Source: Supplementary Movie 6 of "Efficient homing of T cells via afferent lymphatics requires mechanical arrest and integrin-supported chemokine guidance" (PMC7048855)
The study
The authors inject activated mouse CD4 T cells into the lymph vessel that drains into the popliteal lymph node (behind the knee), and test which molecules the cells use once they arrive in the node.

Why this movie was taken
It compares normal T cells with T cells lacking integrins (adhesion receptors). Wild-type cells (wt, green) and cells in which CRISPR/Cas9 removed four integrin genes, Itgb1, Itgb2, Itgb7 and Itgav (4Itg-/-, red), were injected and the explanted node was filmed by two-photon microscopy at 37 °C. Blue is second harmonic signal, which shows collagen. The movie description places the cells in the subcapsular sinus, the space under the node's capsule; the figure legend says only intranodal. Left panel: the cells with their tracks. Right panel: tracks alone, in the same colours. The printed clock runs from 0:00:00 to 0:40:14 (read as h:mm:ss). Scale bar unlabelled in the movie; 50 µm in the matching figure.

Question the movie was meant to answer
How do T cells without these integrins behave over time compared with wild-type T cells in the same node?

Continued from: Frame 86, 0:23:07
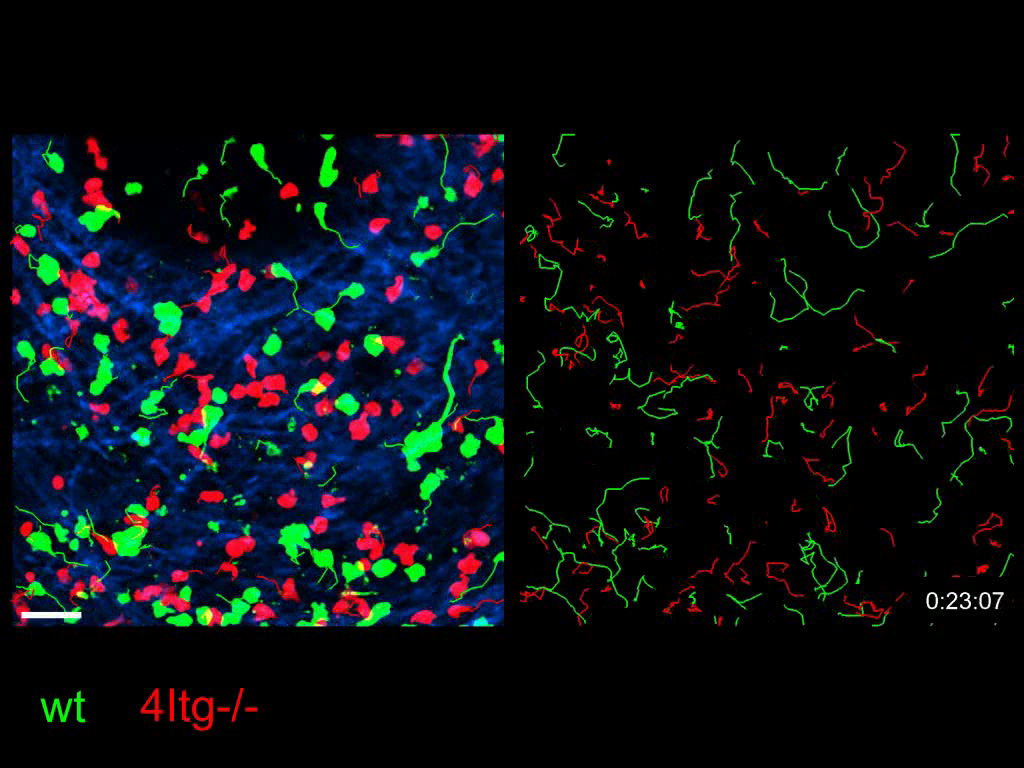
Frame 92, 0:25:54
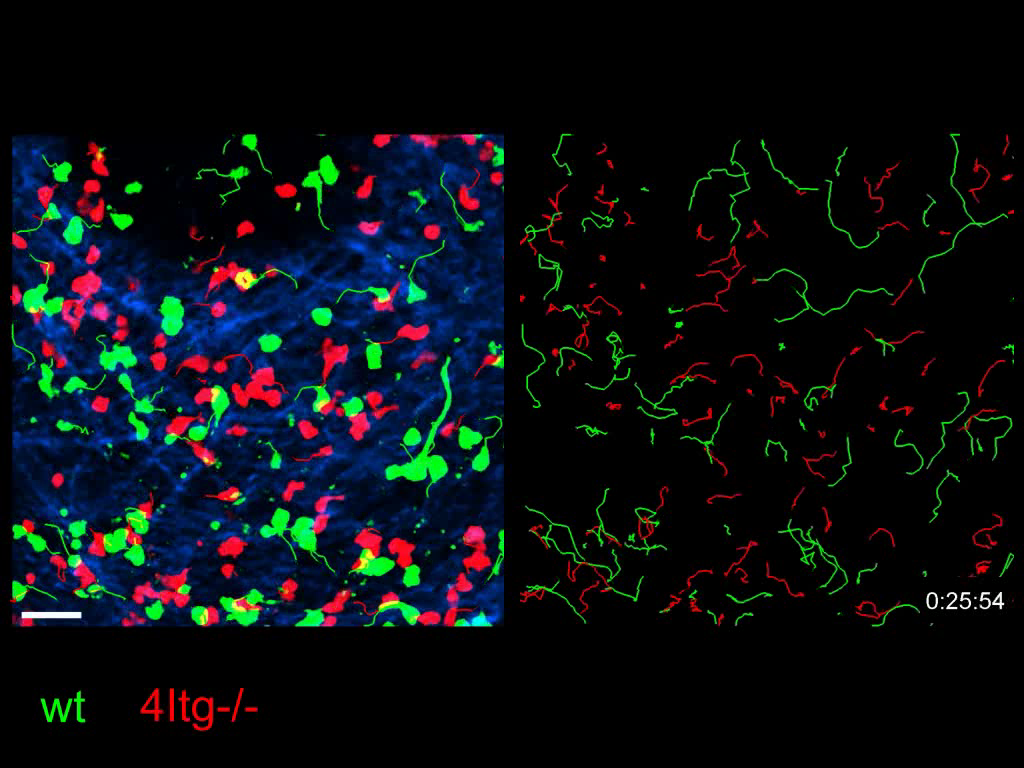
The long-tailed wild-type T cell tears at its held rear. Its tail narrows just before the tip from about 0:24:03, and by 0:25:27 a small labelled piece is left where the tip had been held, while the rest of the tail recoils about 20 µm toward the body, if the bar is 50 µm. The hold therefore outlasted the tail, and tension broke the cell's own rear. In cultured T cells, blocking the release of LFA-1 adhesions gives long rear extensions that rupture and shed LFA-1 behind the cell (PMC2994845), so integrin grip is a plausible cause here, though a tight gap could hold a tail too. The front meanwhile spreads against wild-type neighbours.

Other wild-type runs continue. The cell that passed its round neighbour crawls another 25-30 µm to overlap a mutant, and the one entering the fibres turns and presses deeper among them.

Several mutants also travel. The mutant long overlapped with a wild-type cell pulls away by about 20 µm while its partner stays. A second stretches with a broad front and tapered rear as it leaves another wild-type cell; a third moves about 25 µm toward the central group. Their actin motor can still build a front, but many mutants remain local.

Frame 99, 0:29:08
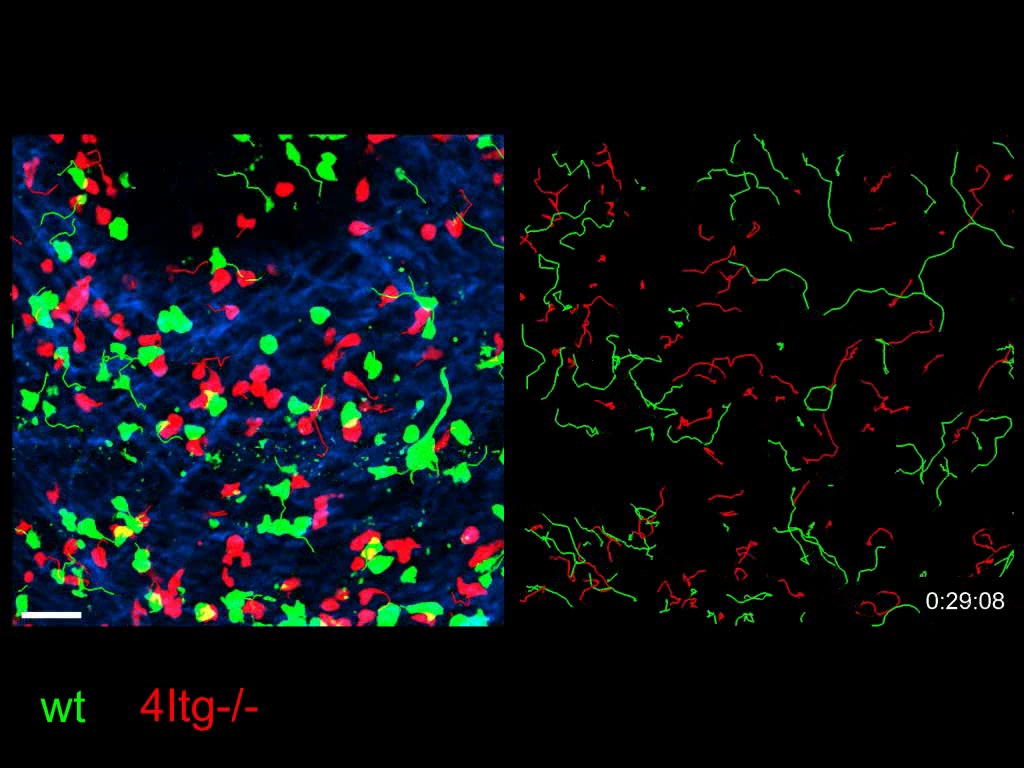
Wild-type T cells still make the clearest long runs. The one that had reached a mutant near the fibre-rich border continues around a bend and advances about 40-50 µm, if the bar is 50 µm, near 15 µm/min; its path crosses another wild-type track, so a swap is possible. Another wild-type cell slips past two mutants, while round wild-type cells nearby stay parked, so motility remains divided between runners and resting cells.

The long-tailed wild-type cell first stretches further. Around 0:27:17-0:27:45 its neighbours have moved clear, and it alone spans about 110 µm, from thin tail to club-shaped front. The front then broadens, partly as a neighbour joins its outline, and draws back about 20 µm, while the torn tail tip slides only about 10 µm and the lost piece stays where it was left. Breaking the first hold did not free the rear, so the tail is probably held at more than one place.

Among the mutants, one comes out of the noisy strip and travels perhaps 35 µm into a mixed group, probably also changing depth. A central mutant stretches to overlap a wild-type cell, and another forks, but neither gains much distance. This again fits active actin that seldom sustains displacement.

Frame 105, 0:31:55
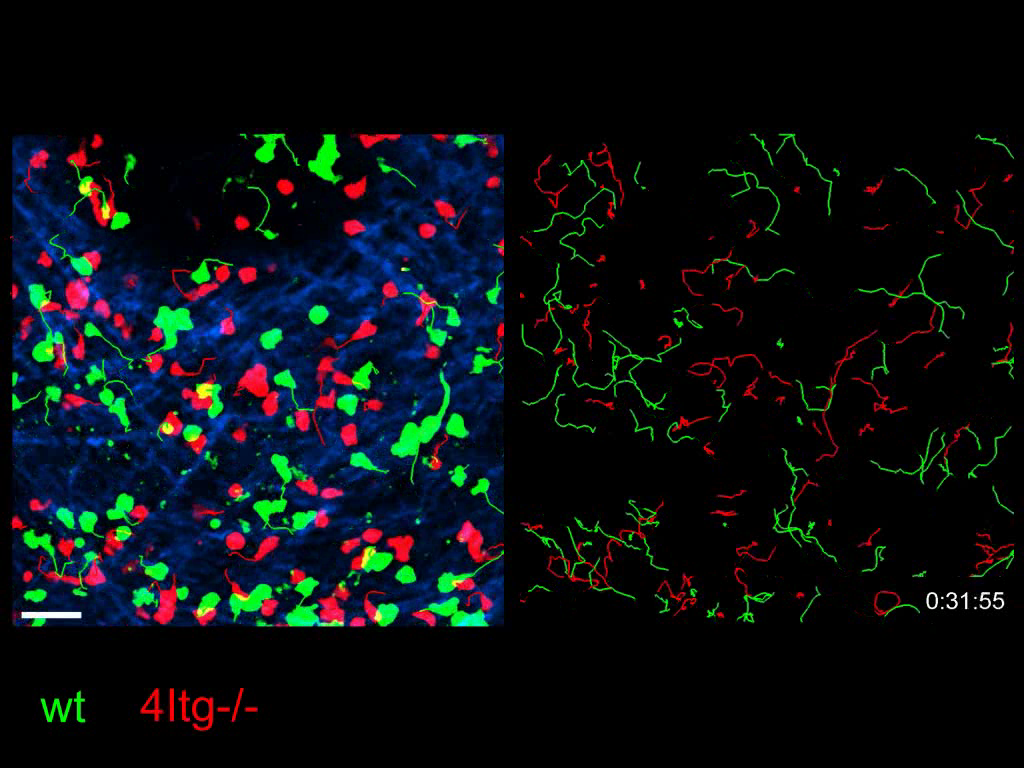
The long-tailed wild-type T cell is still held at its rear. Its tail tip stays in place while the broad front narrows and its lower edge draws back, partly overlapping the smaller round neighbour again. The front gains nothing, so pulling at the front and release at the rear remain uncoupled, whether adhesion or a tight gap holds the tail.

Around it, a smaller wild-type cell crawls about 15 µm away, if the bar is 50 µm. In the central group another wild-type cell leaves a mutant, turns sharply and gains about 25 µm, while round wild-type cells stay parked.

Mutants still produce real runs. One separates from a round mutant, stretches out and travels roughly 30-35 µm around it, over 10 µm/min, while the round one stays. Another draws out a bulky front and thin tail yet advances only about 15 µm. Most central mutants stay clustered. Integrin loss thus seems to make productive runs rarer, rather than necessarily slower once they begin.

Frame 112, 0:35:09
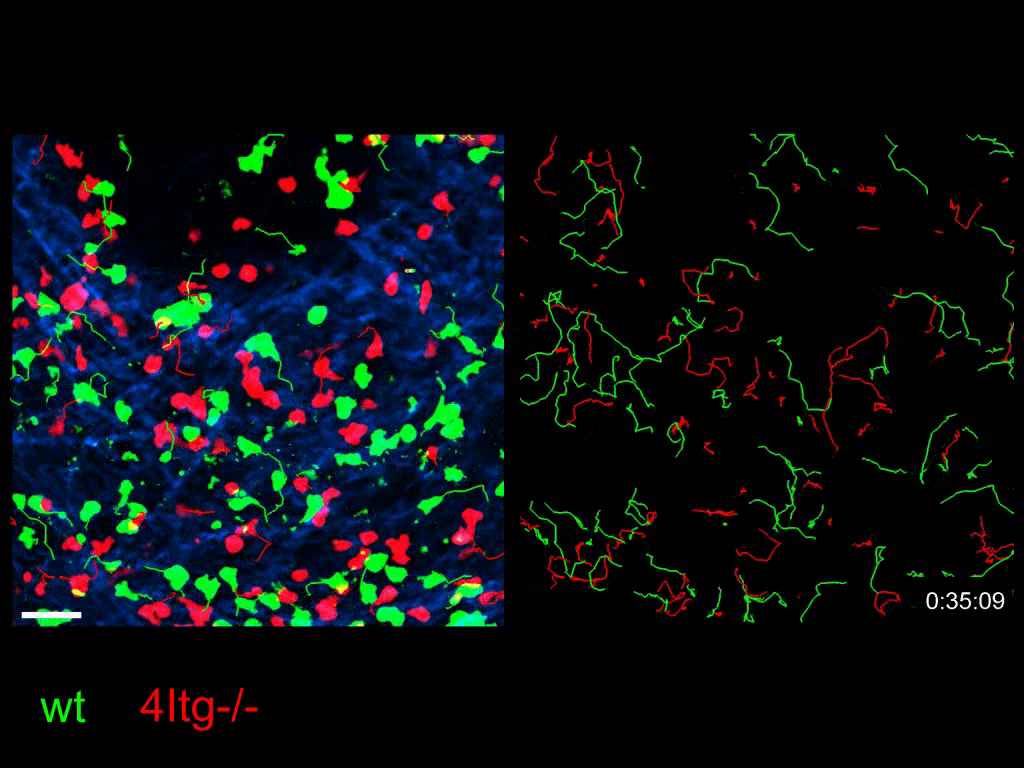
The long-tailed wild-type T cell ends its stretch from both ends. Its front draws back toward the tail, and at 0:34:42-0:35:09 the last 10 µm or so of the tail, if the bar is 50 µm, appears cut off from the rest, joined at most by a thread too thin to see. The main body shortens to roughly 35-40 µm. Contractile tension probably outlasted the front's traction and again strained the held rear to breaking. The retreat exposes separate compact wild-type cells below, so part of the broad front I described was neighbours.

Other wild-type cells keep running: one travels about 35 µm and spreads beside a mutant group, another covers roughly 40-45 µm between fibres, and a third joins a lobed wild-type group, where outlines merge. Round wild-type cells stay parked.

A mutant crawls about 25 µm to that same group, and the one with a bulky front and thin tail bends its front but gains only about 15 µm. Most central mutants remain local, again suggesting working actin without sustained traction.

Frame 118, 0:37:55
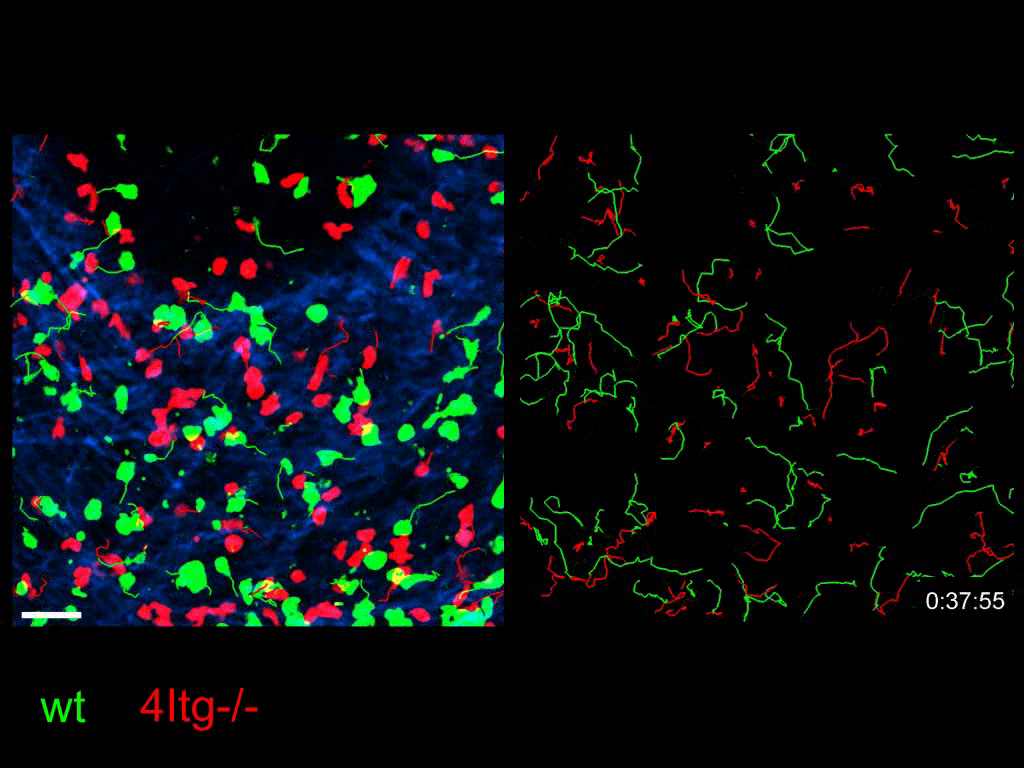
Wild-type T cells keep converting shape change into travel, and their groups prove temporary. The lobed wild-type group stretches along the fibres and breaks up after about 0:37:00. One cell leaves it and advances roughly 25-30 µm, if the bar is 50 µm, to touch another wild-type cell that has itself crawled about 20 µm off a mutant. That group was therefore a passing assembly, without firm cohesion.

In the collagen-poor area a wild-type cell has reversed and run back about 40 µm, near 15 µm/min, ending beside a mutant as a thin, dim body, perhaps changing depth. So it can rebuild its front on the opposite side and still move fast.

The formerly long-tailed wild-type cell loses the last of its old tail, which thins and breaks into small pieces by 0:37:55. Its bulk now forms a lobe on one side with a blunt arm on the other, so it is probably setting up a new axis.

Mutants reshape more than they travel. One draws out into a rod with little net gain, and another curls into a crescent against a wild-type cell that shifts past it. Most central mutants remain local.

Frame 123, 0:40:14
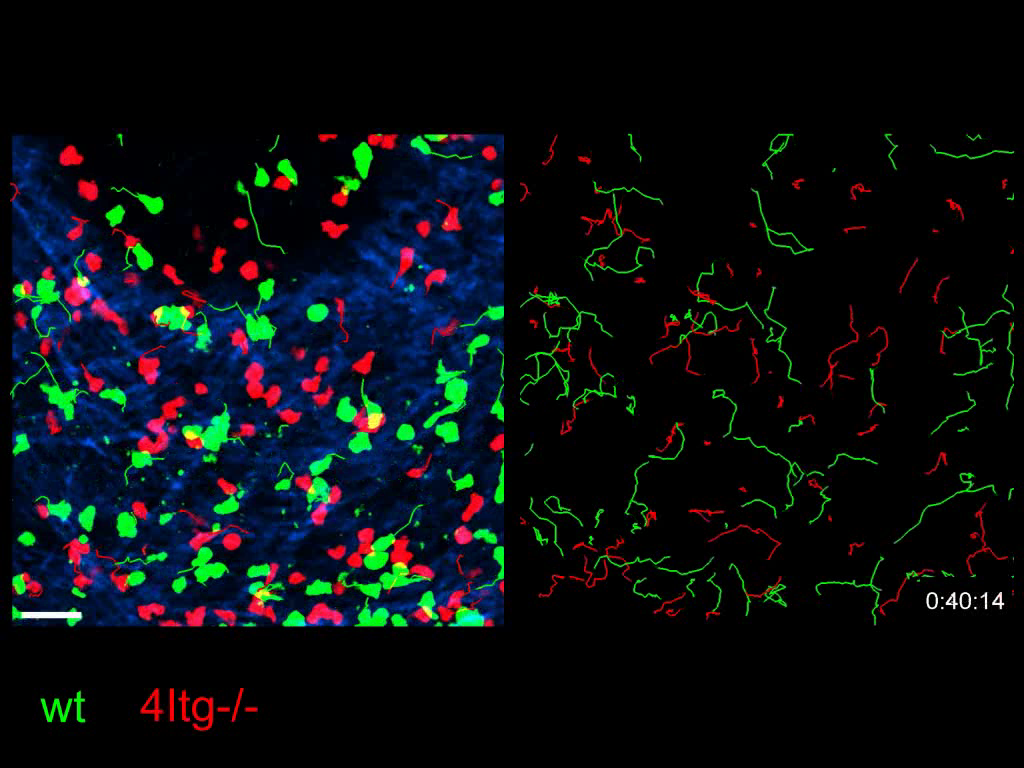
Wild-type T cells end the movie as they have behaved throughout, some running and others resting. One crawls about 25-30 µm, if the bar is 50 µm, into a group of mutants, while a compact wild-type cell near the collagen border stays almost fixed. A large lobed wild-type body among mixed cells far from the collagen-free gap breaks within about 30 seconds into several elongated cells that then spread slightly; it was probably a packed group, since division would not yield so many cells at once. The cell that lost its long tail moves its bulky lobe roughly 10-15 µm while its blunt arm stays put, so it can advance from a new front.

Among the mutants, one moves roughly 20-25 µm away from a round mutant. The rod I described as one stretched mutant resolves into two compact bodies, so it was probably two neighbours. A teardrop-shaped mutant gains little ground.

Over 40 minutes, mutants kept reshaping and sometimes ran, but wild-type cells more often turned motility into distance, and the gap is wider in the last ten minutes than in the first. Integrins therefore seem to support sustained travel here without being essential for movement; the node layer remains unresolved.

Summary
Activated CD4 T cells crawl inside the node, probably by actin-driven protrusion and contraction, with integrins able to link that force to their surroundings. Both genotypes start intermingled among collagen fibres (0:00:00) and crawl in many directions by 0:01:51, which argues against passive flow. By 0:04:10 the typical cell of either genotype has gone only about 10 µm, but the fastest wild-type cells have gone 45-50 µm and the fastest mutants about 25 µm. Wild-type runs reach 10-15 µm/min if the bar is 50 µm, broken by pauses, turns and reversals. Integrin-deficient cells keep bending, stretching and occasionally running, but more of them stay local. Cells of both genotypes stay parked for long periods, and mixed groups form and dissolve (0:23:07-0:25:54, 0:37:55). One wild-type cell with a held rear stretches to about 110 µm (0:27:17), loses a piece of its tail by 0:25:27 and more from 0:34:42, and then re-forms on a new axis. From about 0:07 a collagen-free gap with T cells in it widens at one border, probably because the tissue shifts in depth.

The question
Partly answered. T cells lacking these integrins stay motile and change shape throughout but travel less. Approximate centroid tracking of all cells, parked ones included, gives about 5.6 µm/min for wild-type and 4.3 for mutants. Net displacement over 4.6 minutes averages 14 against 10 µm in the first ten minutes and 15 against 8 µm in the last ten, so the contrast widens, mostly because mutants slow slightly. Bursts above 8 µm/min occupy about 14% of wild-type time and 3% of mutant time, at similar speeds. Crowding, the shift in depth and identity swaps limit these figures, and this is one node. A modest loss agrees with β2-deficient T cells elsewhere in nodes, reported as about 15% slower (PMC4865483). In a companion movie with pertussis toxin, which blocks chemokine signalling through Gi, the two genotypes did not clearly differ, though fewer cells were tracked in another node. The movie cannot show exit from the sinus, because depth is unresolved, nor which integrin matters.

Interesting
1. Some mutants make runs at wild-type-like pace. Integrins may mainly raise the chance or duration of a run; incomplete gene deletion in those cells is an alternative. Moderate confidence. Test: measure run frequency, duration and speed separately, in mutants sorted for absence of surface integrins.

2. The long-tailed wild-type cell tore its own rear, leaving a piece where the tip had been held. On ICAM-1, T cells that cannot release LFA-1 also grow long tails that rupture (PMC2994845). The tear is fairly certain; whether adhesion or a tight gap held the rear is a guess. Test: image labelled LFA-1 and stroma, and ask whether the piece carries LFA-1 and whether blocking LFA-1 prevents tearing.

3. At least one round wild-type cell in open tissue stays parked from 0:00:00 to 0:40:14 while others run nearby, and some mutants do the same. Such cells could be resting, held by an unlabelled partner, or dying. The parking is clear, the cause unknown. Test: image calcium and viability reporters with labelled antigen-presenting cells.

